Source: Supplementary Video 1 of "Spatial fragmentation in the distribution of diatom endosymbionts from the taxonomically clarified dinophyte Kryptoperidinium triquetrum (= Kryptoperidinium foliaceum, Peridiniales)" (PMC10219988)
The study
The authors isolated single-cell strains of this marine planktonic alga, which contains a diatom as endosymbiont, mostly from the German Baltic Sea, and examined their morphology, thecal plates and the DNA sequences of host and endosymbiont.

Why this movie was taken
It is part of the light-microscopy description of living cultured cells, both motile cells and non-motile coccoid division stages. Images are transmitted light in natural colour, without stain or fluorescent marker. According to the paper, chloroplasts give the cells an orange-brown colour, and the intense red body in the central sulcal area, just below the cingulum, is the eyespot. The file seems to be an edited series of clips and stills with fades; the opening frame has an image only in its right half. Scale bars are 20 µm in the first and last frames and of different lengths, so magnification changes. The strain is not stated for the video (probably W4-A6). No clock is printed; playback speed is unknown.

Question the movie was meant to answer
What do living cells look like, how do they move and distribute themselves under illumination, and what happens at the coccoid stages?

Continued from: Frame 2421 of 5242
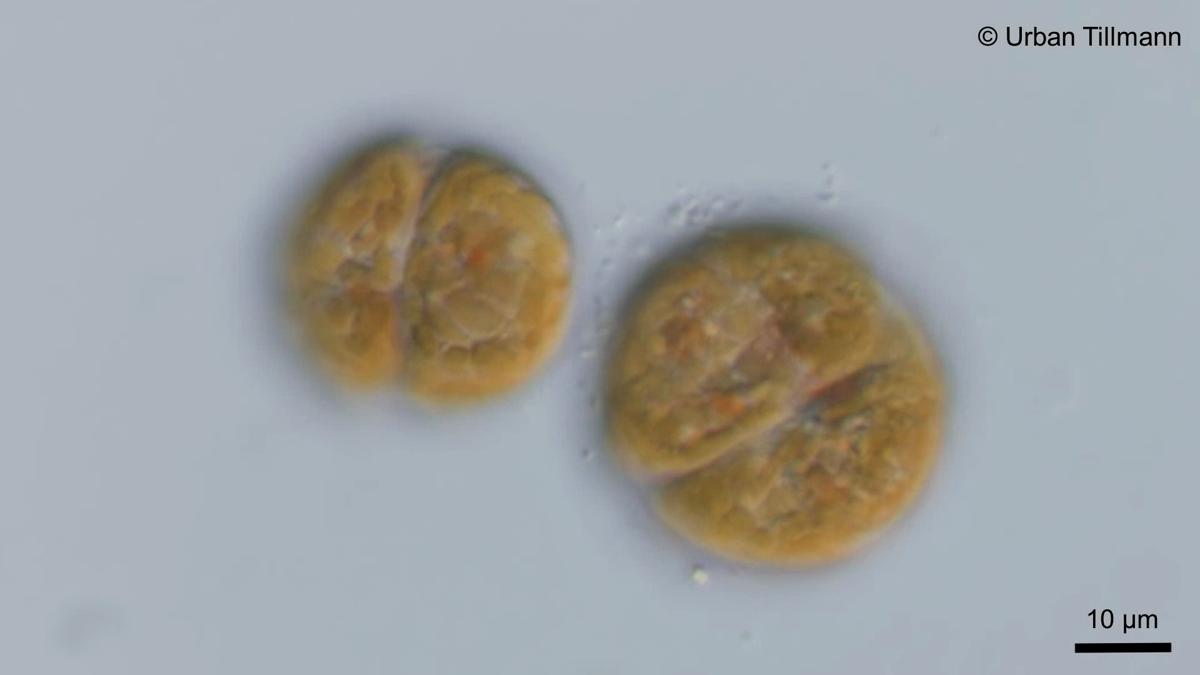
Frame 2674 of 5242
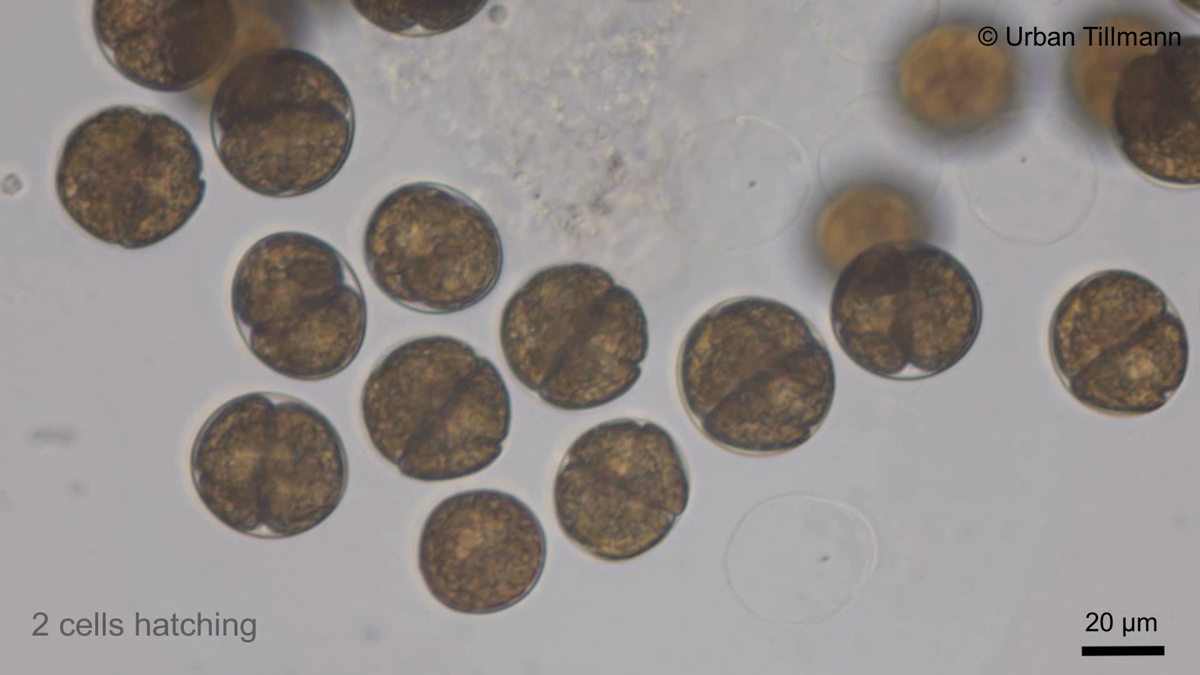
Division takes place inside a shared wall. As focus passes through the pair, a thin, smooth envelope appears around the larger cell, with clear gaps where the cleft meets it, so the protoplast has cleaved while its wall stayed whole. An elongated red body beside the cleft looks like an eyespot, while the rounder ones are probably globules; which daughter owns it is unclear.

A third cell, about 38 µm across, is cut into at least four plastid-filled portions. This supports a second division, although some notches could be new cingula forming. The changes within it are refocusing; no cleft was seen to advance.

In the new group, most cells are two-lobed and 31–38 µm across. The empty envelopes match them in size, strengthening the idea that they are walls left by escaped daughters. Round, apparently undivided cells may simply hide their cleft. The caption announces two cells hatching, but no daughter has emerged yet.

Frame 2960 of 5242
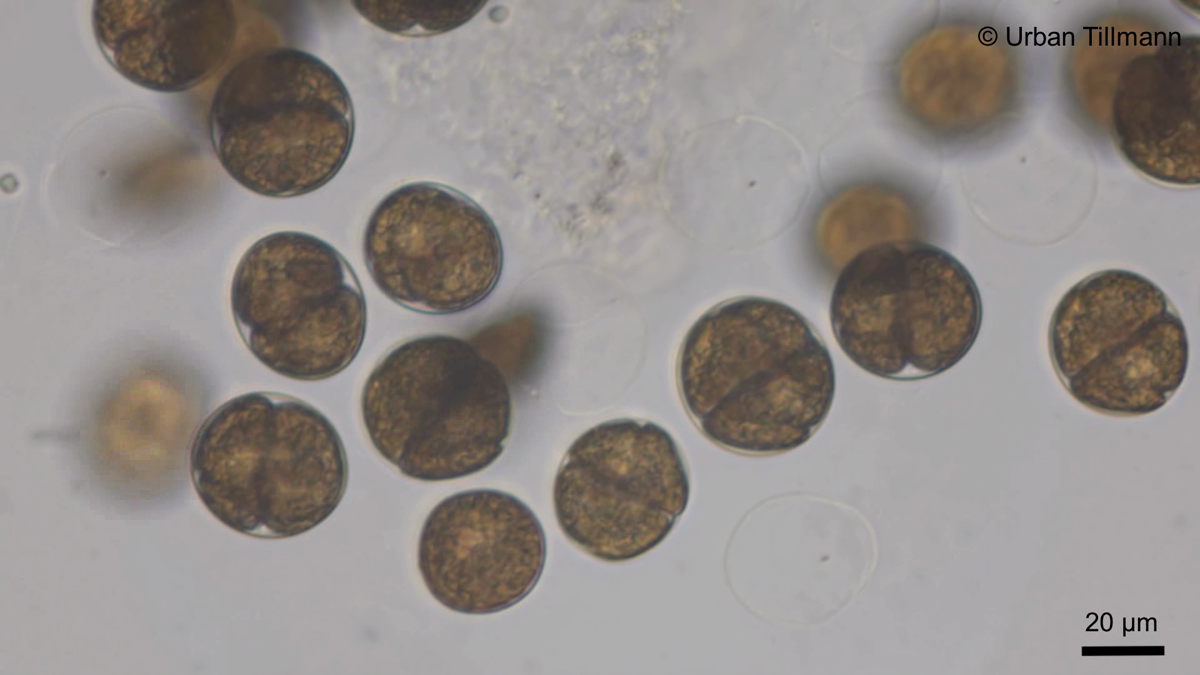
Two coccoid cells complete their division by hatching, releasing daughters almost simultaneously. Each protoplast first bulges and its cleft deepens. The daughters then slide out of the thin wall still side by side, separating only later. The left-hand parent yields two: in the current frame one blurred cell lies over the empty envelope and another beyond it. The central parent's daughters lie partly over a neighbouring coccoid cell, so their count is less certain. They change focal level and position while neighbours stay fixed, so they are probably already swimming, although no flagella are resolved.

The transparent envelopes left behind confirm that the earlier empty ones were shed division walls. Notches persist on the emerging daughters' flanks, so I now read the secondary notches as new cingula, formed before release, rather than a second cleavage.

The wall probably softens or swells locally until the daughters push through; no rupture site is visible. Other cleaved cells have not hatched, so release is not synchronised across the clump.

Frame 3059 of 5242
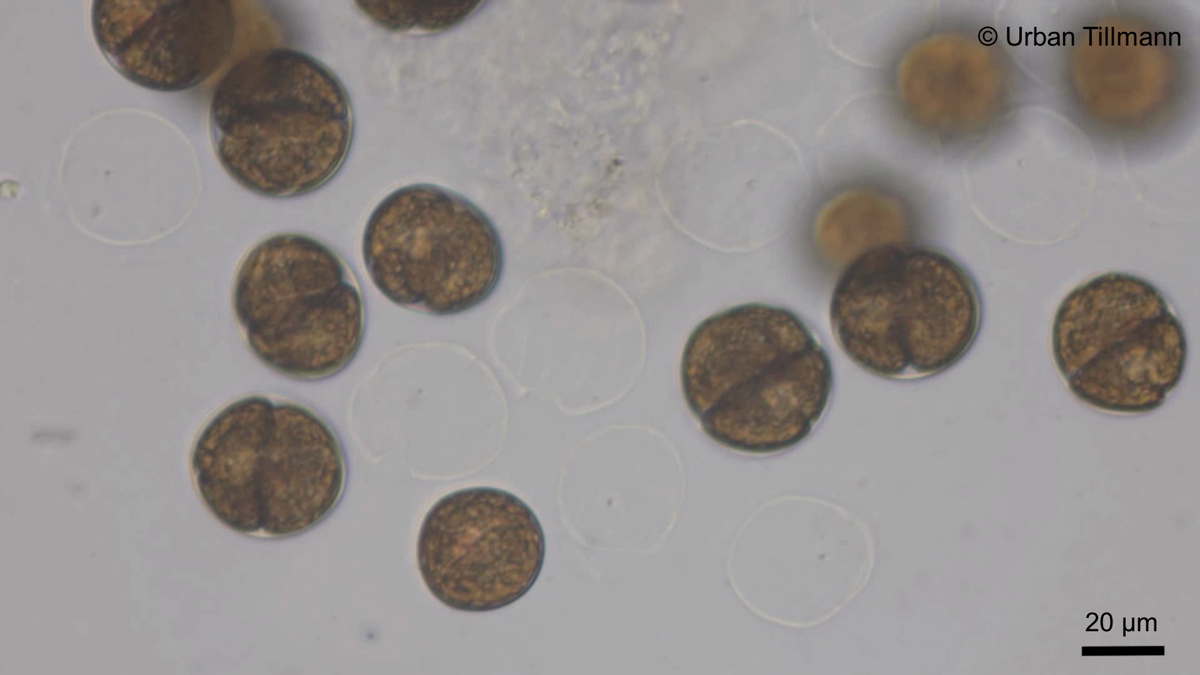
Hatching has spread through the clump: two more cleaved cells near the centre are now only thin envelopes, and a third at the clump's edge has apparently gone too. All were intact shortly before and vanish together while their neighbours' outlines shift slightly, so the movie probably skips time here; their release was not seen.

Before that, the first daughters moved rapidly above the fixed cells, their blurred bodies and shadows crossing one neighbour after another before leaving. This strengthens the case that they swim soon after release, although flagella remain unresolved.

One fresh envelope has a gap with inward-bent edges, a likely exit tear that my last note could not find. The wall otherwise keeps its round shape, so it probably opens locally by softening, swelling or daughter movement rather than dissolving.

The remaining cells show sharper clefts and flank notches, perhaps maturing before hatching, though focus also changed. One round cell now shows a faint diagonal line, possibly a cleft previously hidden.

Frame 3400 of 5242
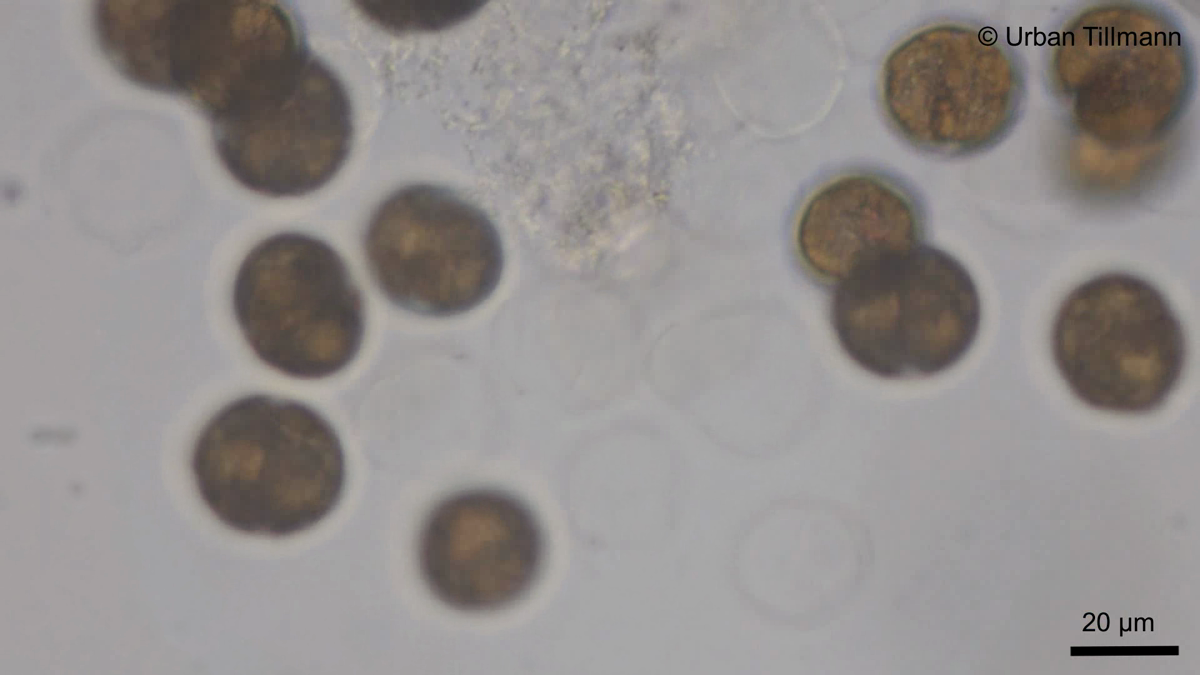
A third marked cell hatches, and this time both daughters can be followed: one cleaved protoplast yields exactly two motile-form cells. The first daughter bulges out on the side facing the clump while its sister remains inside the thin wall, then the sister follows through the same side. The wall stays round as it empties, which supports a local opening rather than general dissolving.

The daughters then rise out of the settled layer, with focus following them. One shows its broad face, with cingular notches at opposite edges and a small central red eyespot; the other shows a narrower, tapered profile. This confirms that the notches seen before release were cingula, and that daughters leave already fitted with an eyespot and plastids. The broad daughter is nearly as wide as its parent, so flattened sisters were probably packed face to face.

Both have now left this area, presumably swimming. A blurred body beside an upper coccoid cell may be one of them or another hatchling.

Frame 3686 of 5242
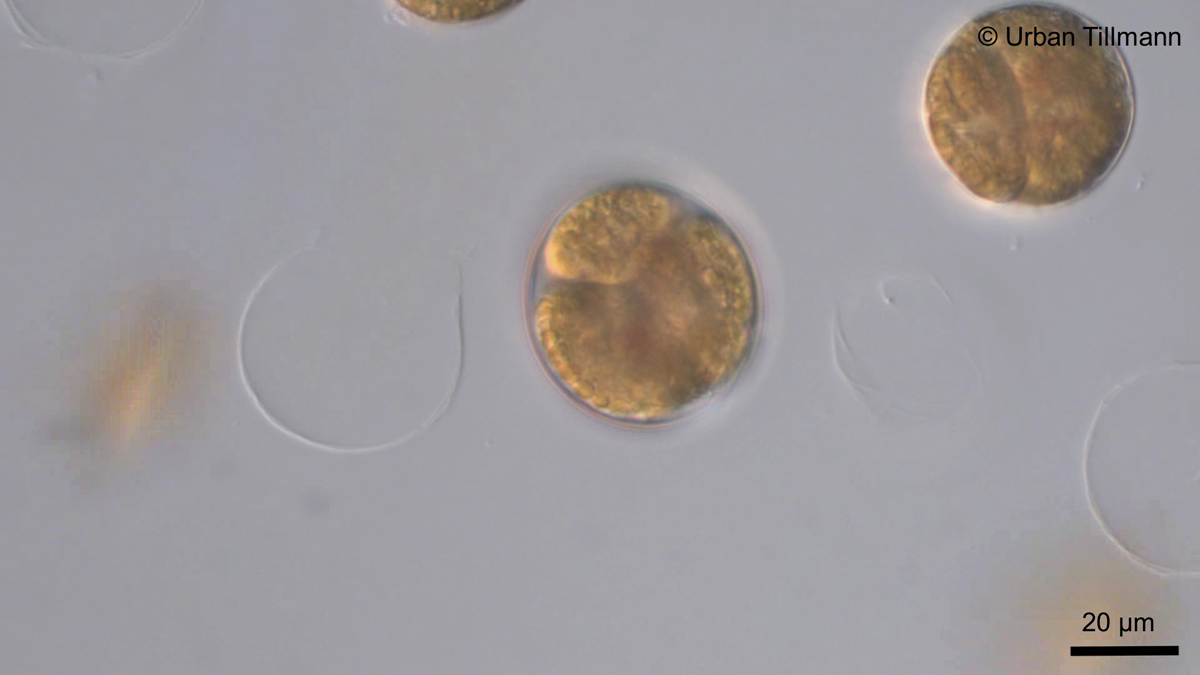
A coccoid cell in this new clip divides twice before hatching, releasing four daughters, as the caption says. The protoplast squeezes out through one side of the wall. Two daughters emerge at the front, still close together at an angle, while the rest remain inside. Later one daughter is in the wall, another touches it outside and two more appear beyond, so all four are visible together. An eyespot-bearing cell passing nearby is drawn into curved streaks, probably by its own fast turning; it could have come from elsewhere.

The last daughter, about 33 by 23 µm, leaves with cingular notches and red eyespot, trailing a thin thread that is probably its sulcal flagellum. So my rejection of a second cleavage was too broad: some cells do cleave twice, and the secondary notches may have been either. Two divisions without growth between would also help explain the strain's small cells.

The empty wall, about 42 µm wide, keeps its curve around a gap of roughly 25 µm, clear evidence of local opening. The neighbour's multiple clefts suggest four portions too, but it has not hatched.

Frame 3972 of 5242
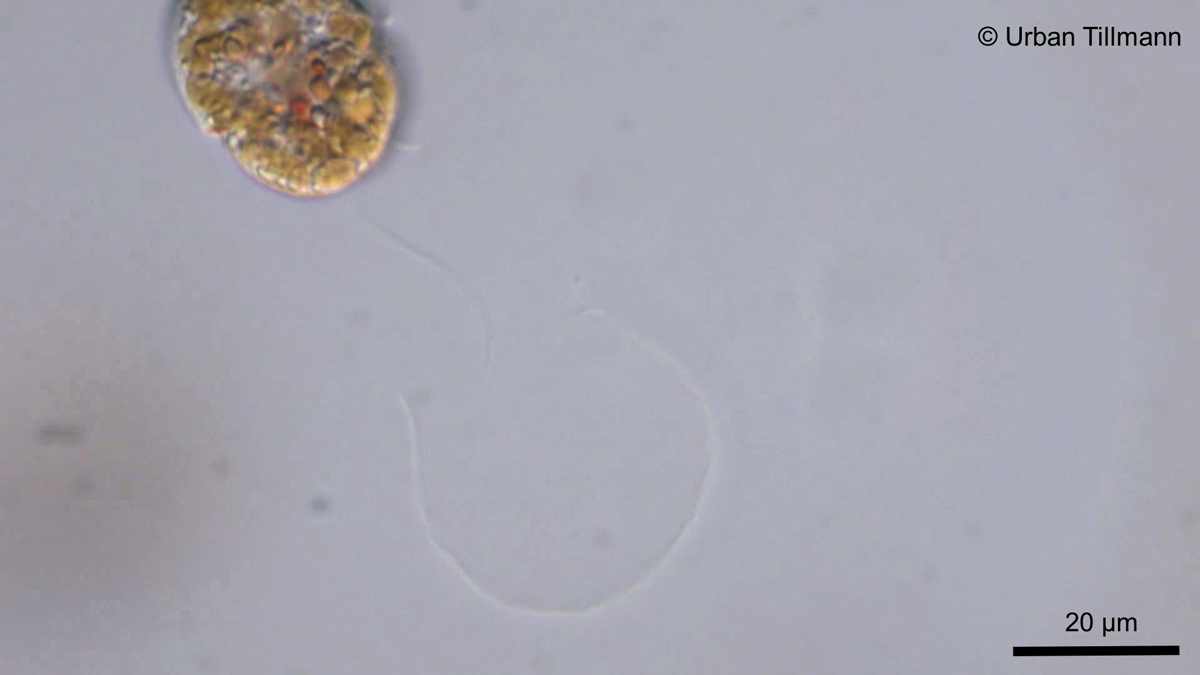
Another twice-cleaved coccoid cell hatches from start to finish in a closer clip, its daughters leaving one behind another. The clefted protoplast, about 38 by 34 µm, bulges on one side. Four daughters then slide out in a touching chain. The last sits briefly alone in the wall, then follows through the same opening.

The wall remains about 37 µm wide with a 24 µm gap, so the opening is local and barely wider than the last daughter (about 31 by 22 µm). The absence of overall wall expansion weakens my swelling idea. Pressure or movement among packed daughters may start the exit, but the last one had room and probably swam out: it leaves epitheca first, with its eyespot in the sulcus and a long thread trailing behind. That thread, about 26 µm of it visible, strengthens the sulcal-flagellum reading. A short thread at its flank may be the cingular flagellum.

The swimmers passing beforehand, one about 20 µm long, came from elsewhere.

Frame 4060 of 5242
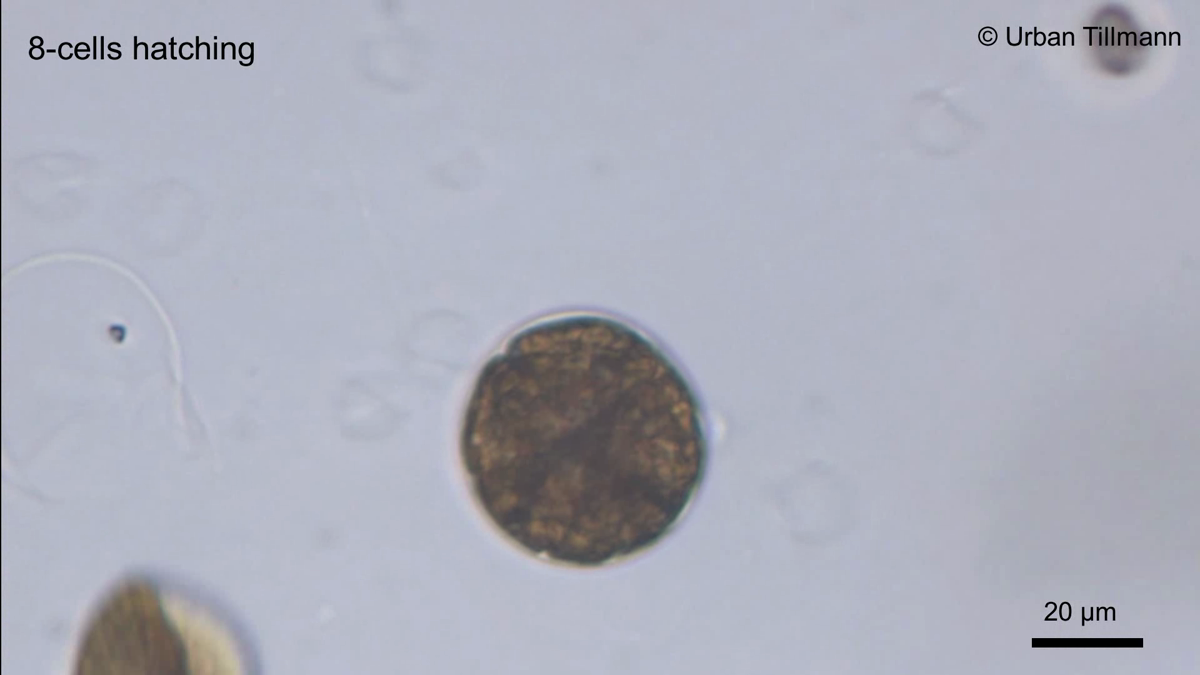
The last daughter completes its exit by moving steadily out of view, its long thread still trailing, which again fits the sulcal flagellum of a swimming cell. The empty wall neither reseals nor dissolves: its broad arc and gap persist, with only brief shifts at the edges as other swimmers pass and focus varies.

The next clip's caption announces eight cells hatching, so three rounds of division inside one wall. This coccoid cell, about 45 µm across, is still closed. Dark lines radiate through its plastid-filled protoplast and a notch marks its edge, consistent with tightly packed daughters, but eight cannot be counted yet. It looks very dark, probably because light crosses many stacked plastids.

Its volume is roughly 1.7 times that of the previous 37 µm wall, so larger mothers might divide more often, as in some multiple-fission green algae. But the first four-daughter mother left a wall about 42 µm wide, close to this one, so size alone is a weak explanation. An opened wall nearby probably marks an earlier hatching.

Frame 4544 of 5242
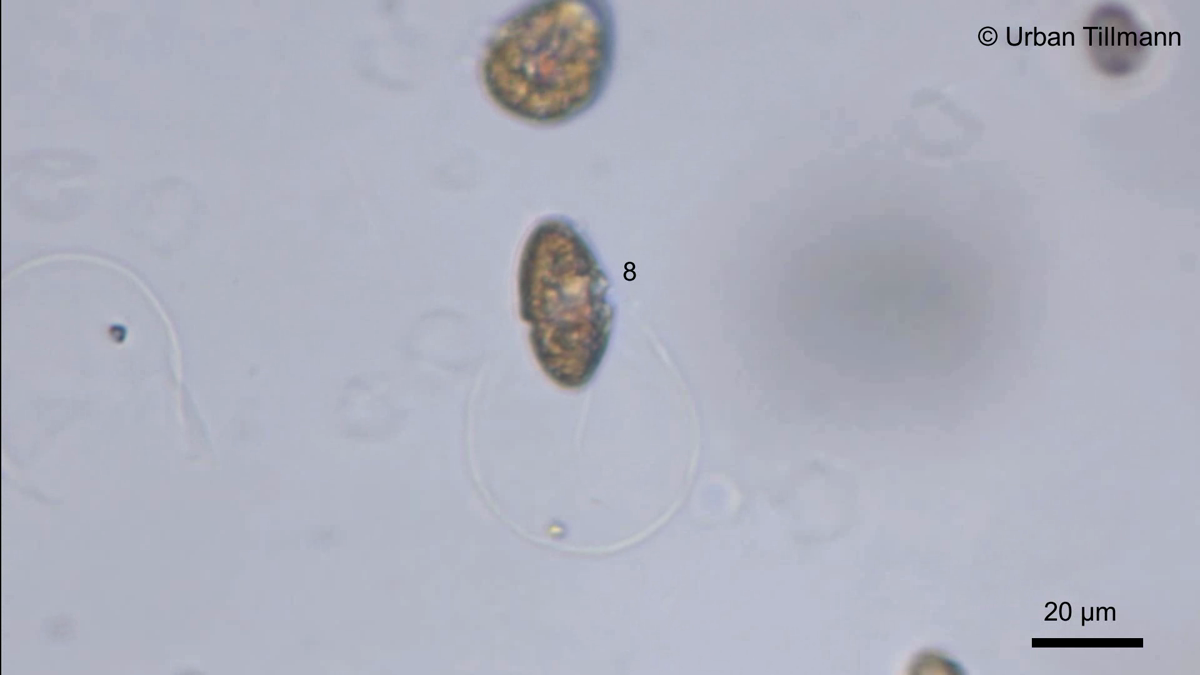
The large coccoid cell empties completely, its daughters leaving through one side. The protoplast first bulges at the edge notch, where a thin clear rim domes over it, so the wall probably yields locally under packed daughters. The leading daughter squeezes through a constriction, then several leave quickly as a crowded, touching chain. The last two, at first overlapping within the roomy wall, leave more slowly, one behind the other, probably by swimming.

The movie's numbering reaches eight, fitting three divisions, although all eight are never visible together. Daughters look paler once separated, supporting stacked plastids as the cause of the parent's darkness. The last, edge-on, is about 31 by 16 µm with a cingular notch and central reddish eyespot area; a thread behind it, of which about 10 µm shows, is probably the sulcal flagellum. The emptied wall, about 42 µm wide, is no wider than that of the first four-daughter mother, so mother size alone does not explain the extra division. It stays open and round, retaining one small refractile granule, probably residue.

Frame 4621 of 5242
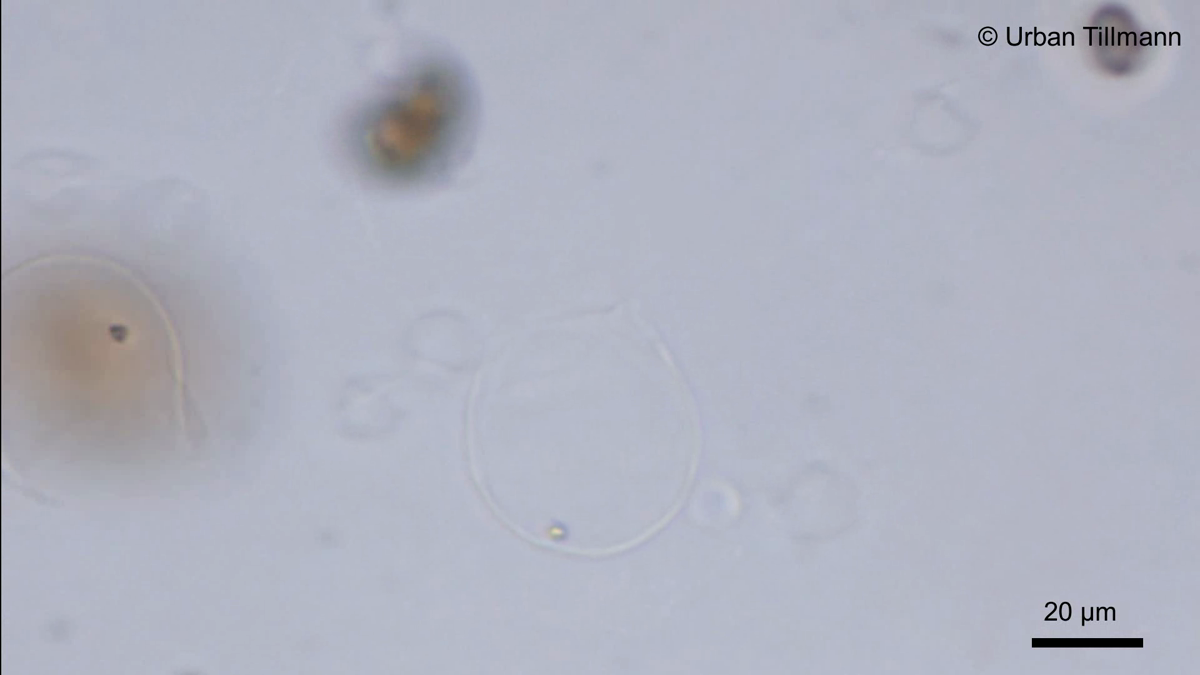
The eighth daughter completes the hatching, leaving the coccoid wall as an independent swimmer. It moves out epitheca first, slowly at about its own body length over most of the interval, then turns sharply and blurs as it leaves the focal plane. Other swimmers cross the area much faster, so this daughter is probably still starting up, or was briefly held back near the wall.

The thread behind it is now visible for 20–30 µm, about a body length; its attachment to the advancing cell supports the sulcal-flagellum reading. Small refractile points shift along the ventral notch near the cingulum, possibly the cingular flagellum, but no beat can be read.

Once the daughter clears the mouth, a faint line appears across it beside a pointed rim. This is probably a torn flap or the opening's edge seen obliquely, not resealing. The rest of the wall keeps its shape, again indicating local opening.

